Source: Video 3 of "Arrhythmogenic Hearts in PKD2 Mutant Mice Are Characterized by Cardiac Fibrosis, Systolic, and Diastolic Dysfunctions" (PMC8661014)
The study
Pkd2 encodes polycystin-2, a calcium-permeable cation channel mutated in polycystic kidney disease. The authors study how loss of Pkd2 affects the structure and function of the mouse heart, and also examine calcium and contraction in cultured heart muscle cells.

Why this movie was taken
It shows cardiomyocytes cultured from dissected hearts of Pkd2+/- (heterozygous) mice, as the comparison for a matching movie of Pkd2-/- cells. Cells were loaded with the calcium dye Fura-2AM (excited at 340 and 380 nm) and imaged at 37°C in a heated microscope chamber. Pseudocolour reports intracellular calcium: purple low, blue-green intermediate, yellow-red high. Single panel. The caption says time is given in seconds:milliseconds, but no clock is visible in the frames seen; frame interval and scale are not known.

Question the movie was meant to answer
How does intracellular calcium behave over time in Pkd2+/- cardiomyocytes, and where in the field?

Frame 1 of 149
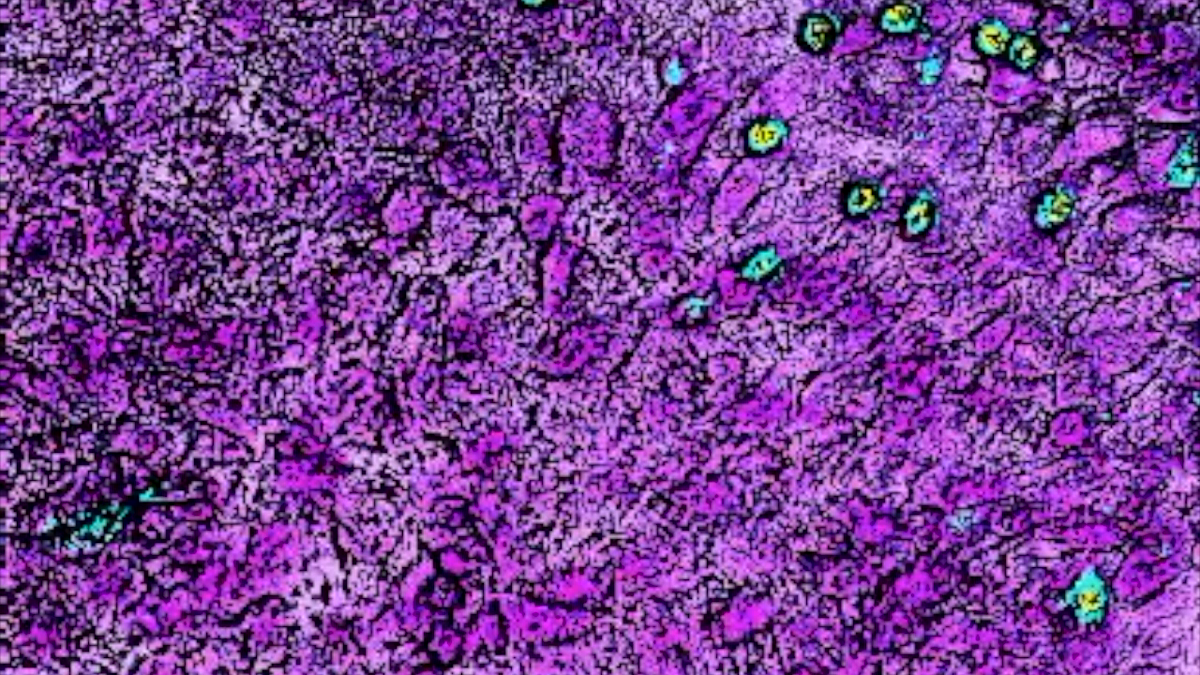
These cultured heart cells form a near-continuous layer, and most of it sits at low cytosolic calcium. In a beating cardiomyocyte, an action potential opens L-type channels, and the entering calcium triggers a larger release through ryanodine receptors in the sarcoplasmic reticulum. Calcium binding to troponin then permits contraction, until SERCA and the sodium-calcium exchanger bring the level down again. Gap junctions can pass excitation between neighbours, so connected cells often fire together. Polycystin-2, found largely in reticulum membranes and cilia, is thought to influence this release and storage. These heterozygous cells keep one intact Pkd2 copy, and the movie asks what calcium rhythm they sustain.

The low Fura-2 ratio across the spread, partly elongated cells fits diastole between beats, but one frame cannot separate that from quiescence. About a dozen small, compact cells, mostly clustered in one region, already have intermediate to high ratios, as does one more elongated cell away from the cluster. The rounded ones are probably stressed, dying or loosely attached cells that cannot clear calcium, although cells caught in a transient are possible. If their signal stays high while the layer cycles, overload becomes likelier. Fibroblasts may also be present, since shape alone does not identify cell type here.

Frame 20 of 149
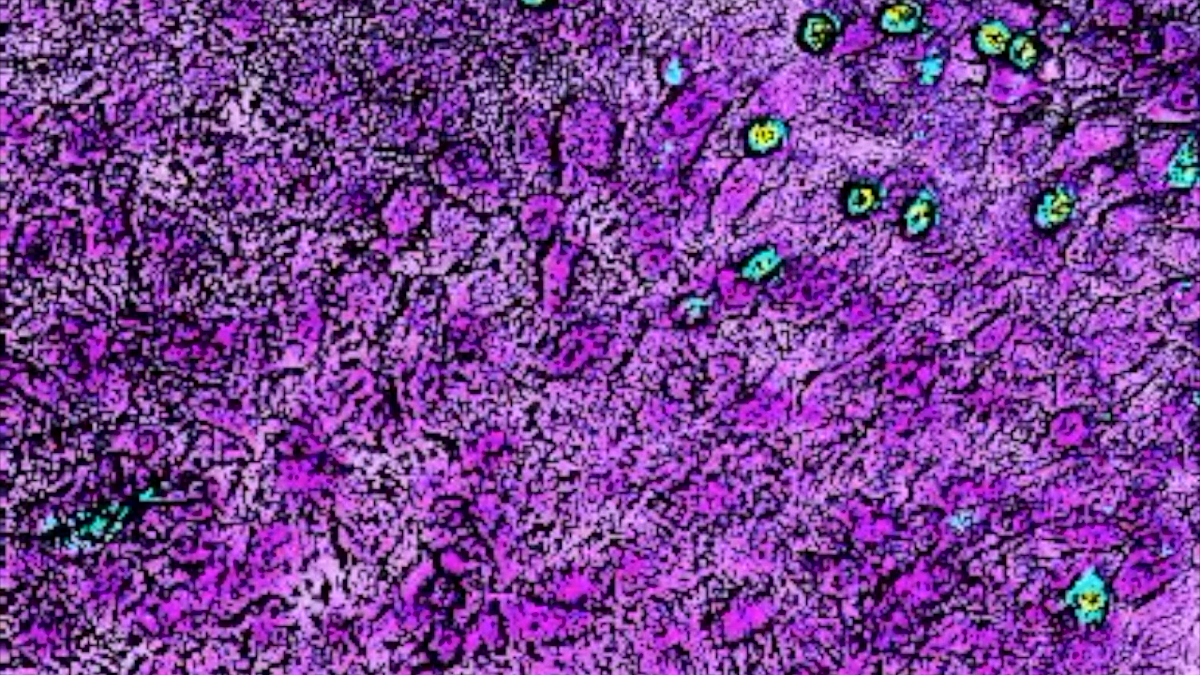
The layer stays at rest: no calcium transient appears in the spread cells, whose Fura-2 ratio remains low with only pixel-level flicker, and no cell visibly shortens. Extrusion by the sodium-calcium exchanger and reuptake by SERCA are probably balancing leak, which holds cytosolic calcium at a diastolic level. Because the frame interval is unknown, this could be one long pause between beats or true quiescence, and a transient briefer than the sampling could be missed.

The compact cells and the elongated one also keep their raised ratios, without rising, decaying or recruiting their neighbours. That weakens the idea that they were caught mid-transient, since a beat's calcium normally falls within a fraction of a second, although very fast frames would leave that open. Sustained overload in stressed or poorly attached cells now fits better. Their low-calcium neighbours suggest little effective spread through gap junctions, but thick, rounded cells can also distort the ratio.

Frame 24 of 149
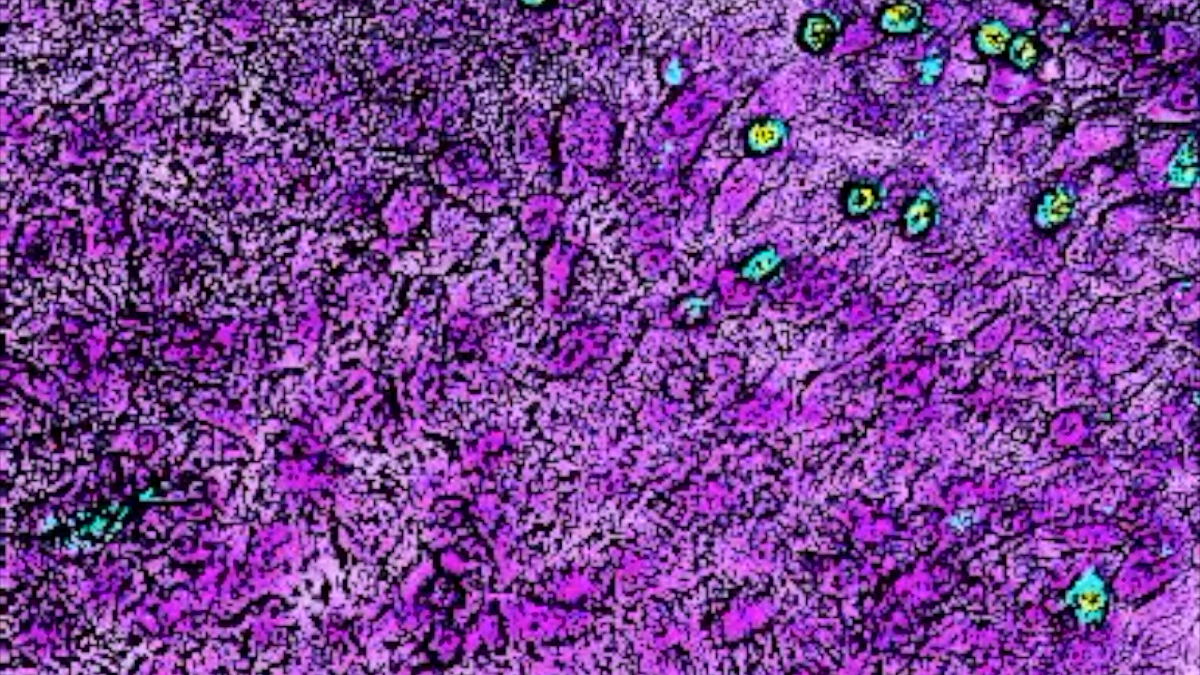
The heart cell layer remains in the same resting state: the spread cells keep a low Fura-2 ratio, with no transient, travelling wave or visible shortening, and the compact cells and the elongated one hold their raised ratios. Over these four frames the differences between cells are no larger than pixel flicker, so neither group is measurably gaining or losing cytosolic calcium.

This short stretch adds little to the choice between a long diastole and true quiescence. The frames are so alike that the video may be repeating one acquired ratio image, in which case the steadiness would say less about the cells. For the same reason, the case for sustained overload in the compact cells is not strengthened here. A synchronous rise across the spread cells would show that they are excitable and coupled, while scattered, unsynchronised rises would point to local release from the reticulum.

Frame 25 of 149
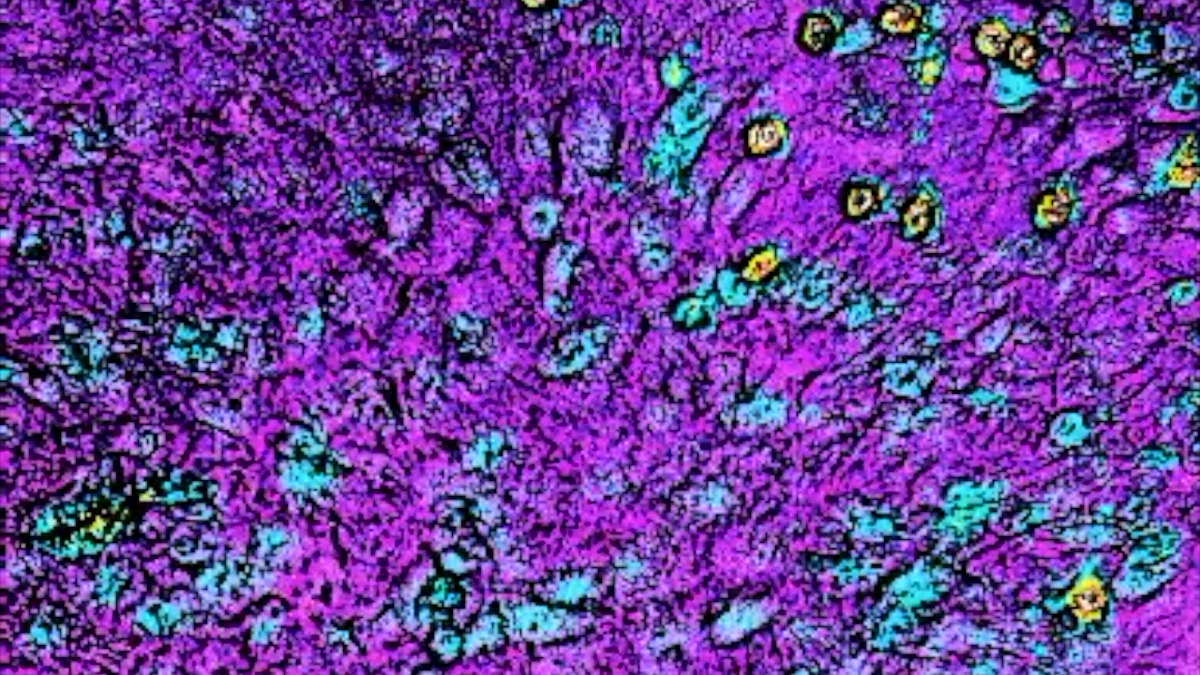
Cytosolic calcium rises together in many cells across the layer, the first activity in this movie. Dozens of spread or elongated cells, low one frame ago, now reach intermediate Fura-2 ratios with no wavefront: cells in every part of the field have gone up by a similar fraction. Near-synchrony over scattered cells suggests a shared action potential, carried by gap junctions through intervening cells and triggering L-type entry and ryanodine-receptor release. The lower-responding areas between them may hold fibroblasts or cells with smaller transients.

The compact cells and the elongated one also climb, from intermediate to high. My earlier view of them as fixed in overload and poorly coupled is therefore weakened: they may have raised resting calcium yet still respond.

After such stillness, the abrupt step supports the suspicion that the video holds each ratio image for many frames, so the true rise time and any spread are hidden. Because even the surrounding layer shifts slightly, a field-wide ratio offset, including motion between the 340 and 380 nm exposures, could contribute. The layer also moves for the first time, by less than a cell outline's width and largely toward a common zone, so shortening is probably just beginning. Recovery toward the earlier level would support a beat.

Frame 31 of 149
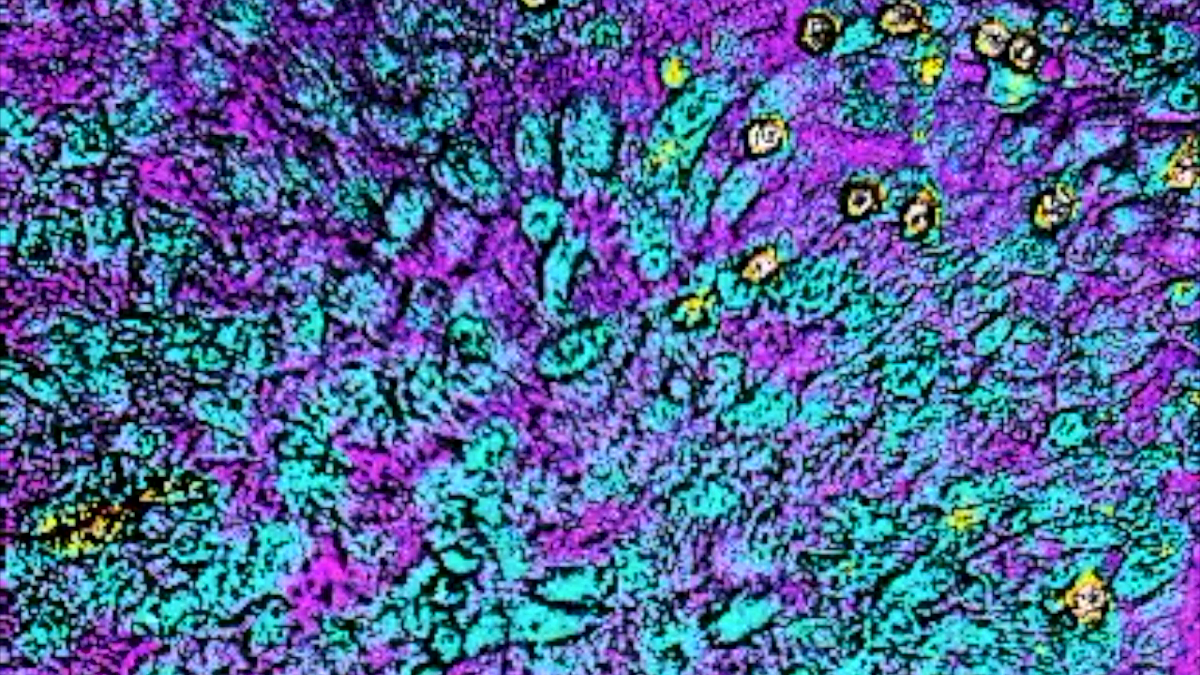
The heart cell layer contracts as its cytosolic calcium climbs further, and most of the layer now takes part. Cells that had just reached intermediate Fura-2 ratios go higher, and many low neighbours join them. Cell outlines are drawn toward a common zone, by about one-twentieth of a rounded cell's width where movement is greatest, while the compact cluster moves much less. Calcium binding to troponin has probably switched on the myofilaments, so the signal belongs to working cardiomyocytes.

The rise shows as a second step after a brief hold, as expected if each ratio image is repeated, so this is probably the upstroke of one shared transient, with ryanodine-receptor release outpacing SERCA and exchanger removal. No front crosses the layer. Late joiners could be newly recruited, but the early cells already had slightly higher resting ratios, so a rise in step from different baselines, or to different peaks, fits well.

Patches between the cells, and part of the area around the compact cells, change least. That weakens my field-wide offset explanation and fits fibroblasts, poorly coupled cells or gaps. The compact cells approach the top of the scale, where dye or display saturation may hide further rise, and the elongated cell also climbs. Recovery is still needed to distinguish a beat from a sustained rise.

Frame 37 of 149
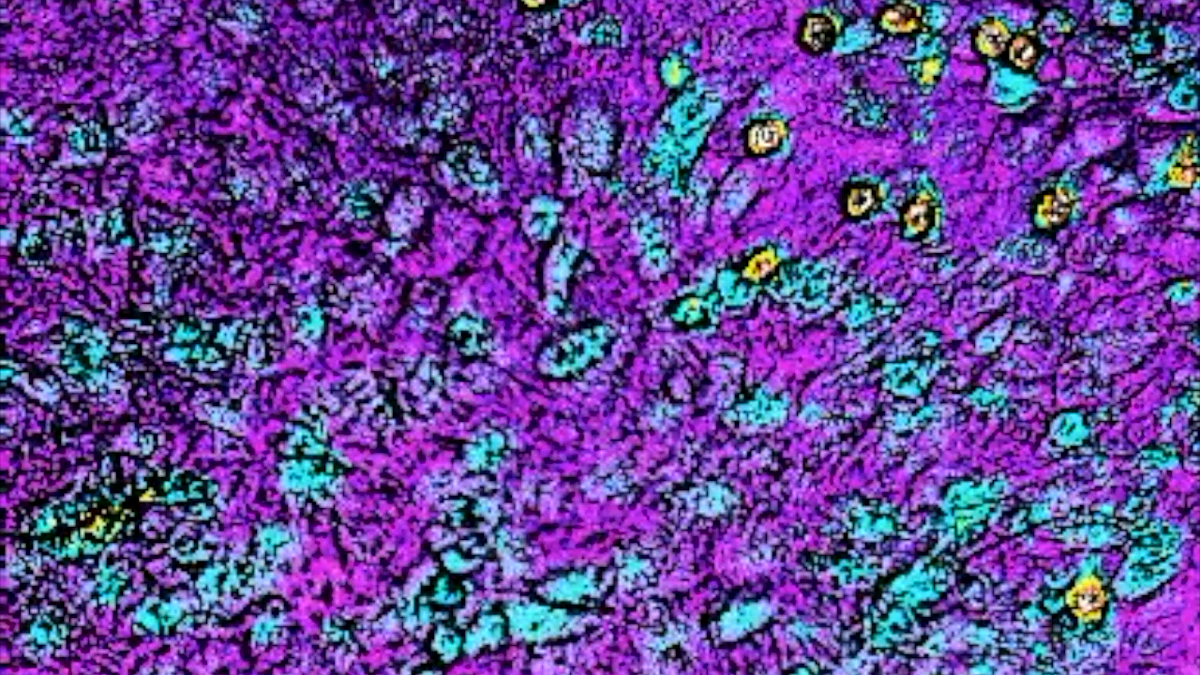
The heart cell layer is now clearing calcium: Fura-2 ratios fall together across the field, and much of the layer drops from intermediate to low. A rise followed by a shared fall supports one transient over a sustained rise. Ryanodine-receptor release has probably ended, letting SERCA refill the reticulum while the sodium-calcium exchanger extrudes the rest. Contraction outlasts the calcium: the cells stay drawn toward the common zone almost as far as before, as expected when force lags the cytosolic signal.

Recovery is incomplete and uneven. Scattered rounded and elongated cells keep intermediate ratios while the tissue between them is already low. These include nearly all the cells that were ahead on the way up, so a larger release or higher baseline explains them at least as well as slow clearance. No front of recovery crosses the layer, though held images could hide one.

The compact cells come down slightly from the top of the scale, and the elongated one loses most of its gain, so my first suggestion that such cells cannot clear calcium looks too strong. One cycle does not establish a rhythm.

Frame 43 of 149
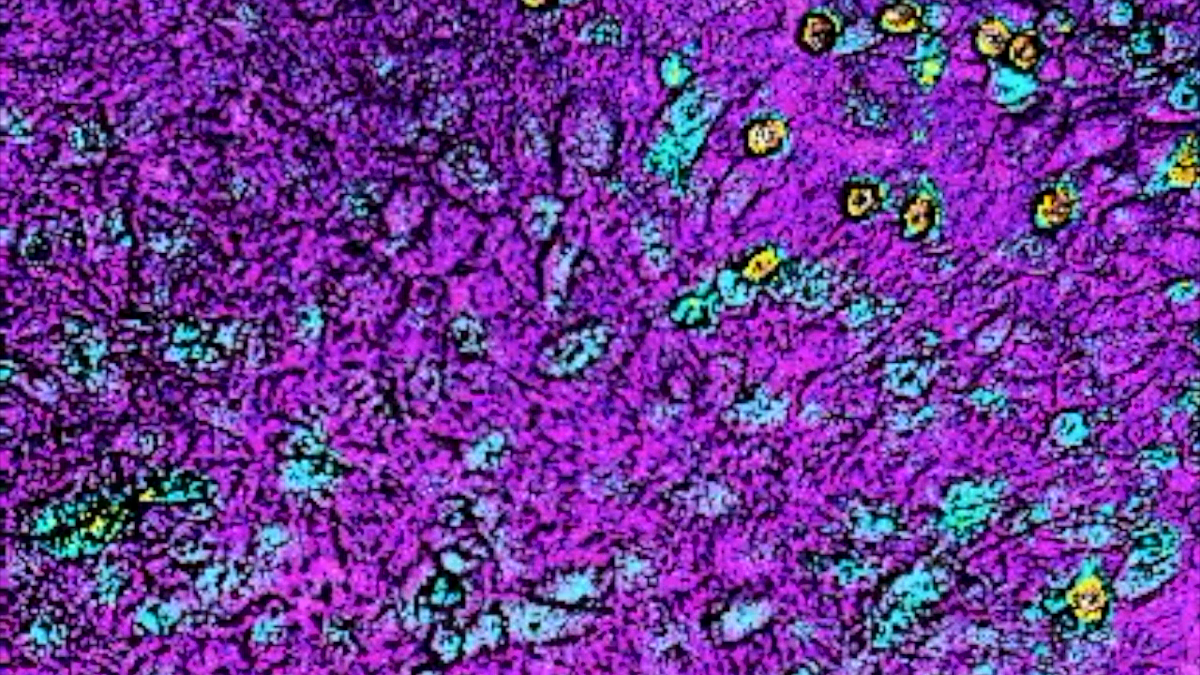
The heart cell layer continues to clear calcium, in a smaller step than the last: many rounded and elongated cells that had kept intermediate Fura-2 ratios now fade toward the low level, and the tissue between them is almost uniformly low. The layer also relaxes, its cells moving well over half of the way back to their resting places. A large fall followed by a smaller one fits removal that slows as cytosolic calcium drops, since SERCA and the sodium-calcium exchanger have less calcium to bind.

The residual signal stays in the cells that led the rise, at almost the same ratios they showed then, while their neighbours are a little lower. A higher peak or baseline in those cells can account for most of this, with slower clearance adding at most a little.

The compact cells change little and stay high, and the elongated one keeps its raised ratio. They responded on the rise, but their recovery is small, so raised resting calcium with weak or slow extrusion is likely.

Changes at frames 25, 31, 37 and 43 strongly support one new ratio image every six frames. The transient is therefore sampled by only a few images, too sparse to time its kinetics or detect fast spread.

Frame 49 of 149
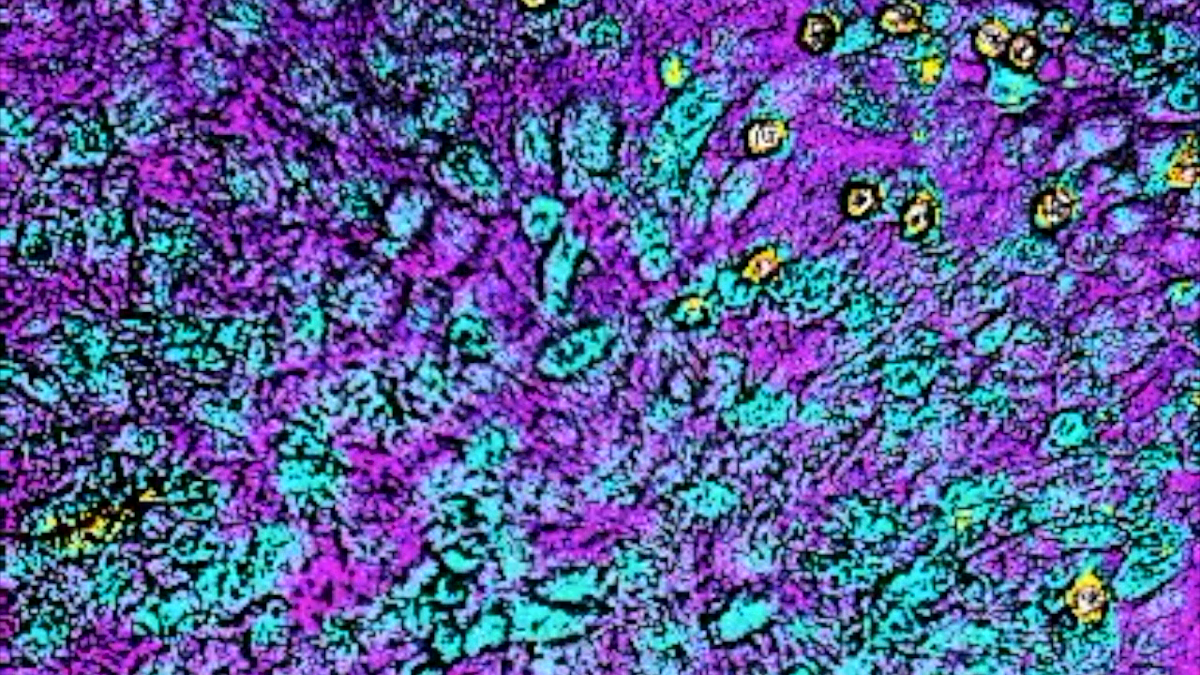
The heart cell layer fires and contracts again: cytosolic calcium rises together in spread and elongated cells throughout the field, in one step after the held low image, and the cells are again drawn toward the same zone. A second shared rise argues for repeated excitation rather than a single release, probably action potentials spreading through gap junctions and triggering ryanodine-receptor release. It also makes simple quiescence unlikely.

Onsets at frames 25 and 49 are four ratio images apart. At frame 25 shortening had barely begun, whereas here it is already as strong as at frame 31, so this beat was probably under way before the image was taken and the true gap is shorter than four images. Sparse sampling and the earlier silence leave regularity unproven.

Cells that had kept some calcium now reach clear intermediate Fura-2 ratios, and many low neighbours join. This release starts before those cells fully recover, so their raised level may partly reflect too little time between transients. Patches among them and around the compact cells stay lower, again fitting non-excitable or weakly responding cells.

Several compact cells and the elongated one also climb, so they respond again despite raised resting calcium. No wavefront is visible.

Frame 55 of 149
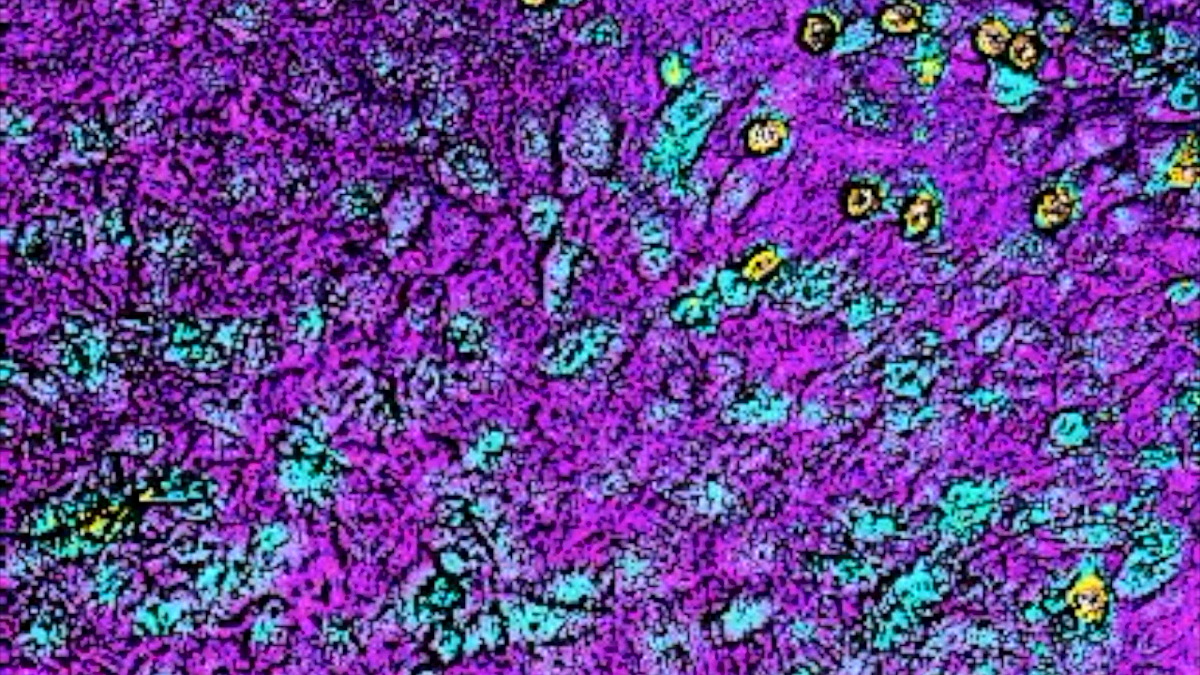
The heart cell layer is already clearing its second calcium load: Fura-2 ratios fall together across the field within one ratio image of the rise, and most tissue between the responding cells returns to a low level. The cells have also moved back to their resting places, so this contraction has ended. A second shared rise and fall strengthens the case for repeated excitation, with SERCA and the sodium-calcium exchanger probably restoring diastolic calcium.

The first transient climbed over two images and its cells were still shortened at a similar average ratio on the way down. This one shows a single raised image and is mechanically over by the next. It was probably sampled later in its course, and may also be briefer.

Many of the same rounded and elongated cells again stay intermediate, so the uneven recovery is probably a property of those cells rather than chance. They also led the first rise, which favours higher peak or resting calcium over slower removal. One small cell beside the compact cluster drops from high to intermediate, while most compact cells and the bright elongated one stay raised.

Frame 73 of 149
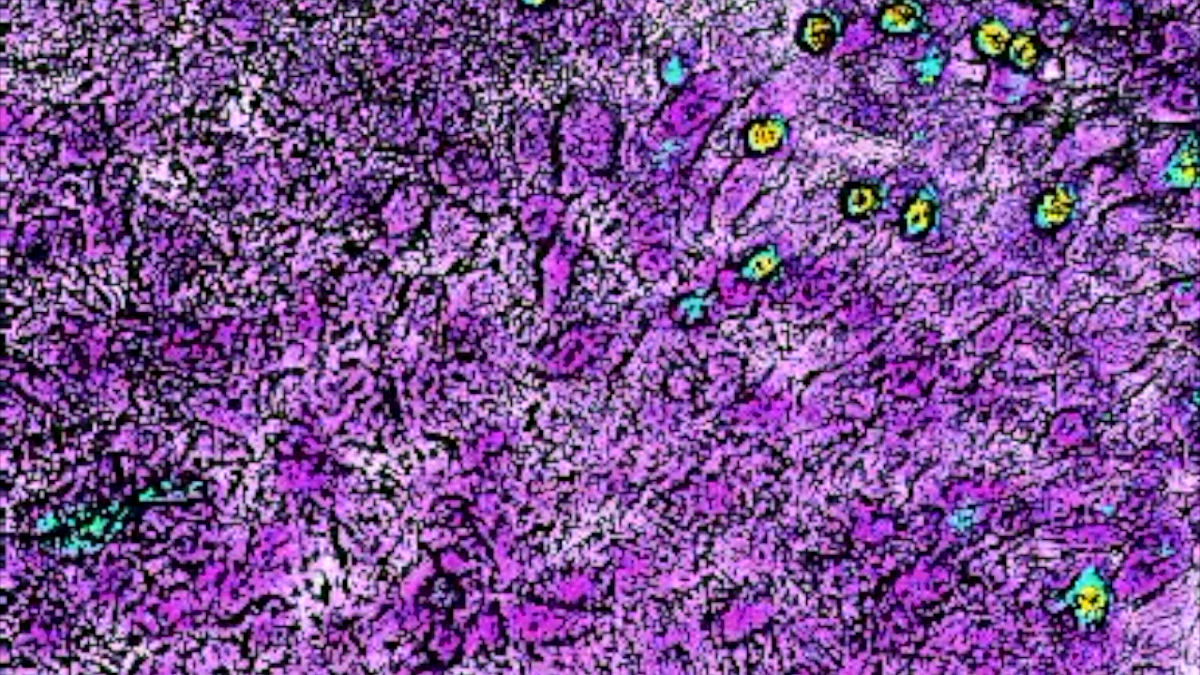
The heart cell layer completes its recovery from the second transient, and nearly all the spread and elongated cells that had stayed intermediate reach low Fura-2 ratios. They can therefore clear their load, probably through SERCA and the sodium-calcium exchanger, and a permanently raised baseline no longer explains most of the uneven recovery.

The fall is slight at first, then large, then continues. This does not match the steadily slowing removal I inferred from the first transient, although unseen beats between sparse images could distort the decay. The layer stays at its resting position in every one of these images, so none of them catches a contraction. No third rise appears after another four ratio images, so the earlier interval does not repeat at this sampling.

The compact cells fall from near the top of the scale but remain high, and the bright elongated cell drops to intermediate, so both lose calcium yet keep a raised level. Because the areas between cells also shift, a background or ratio offset may exaggerate the final drop.

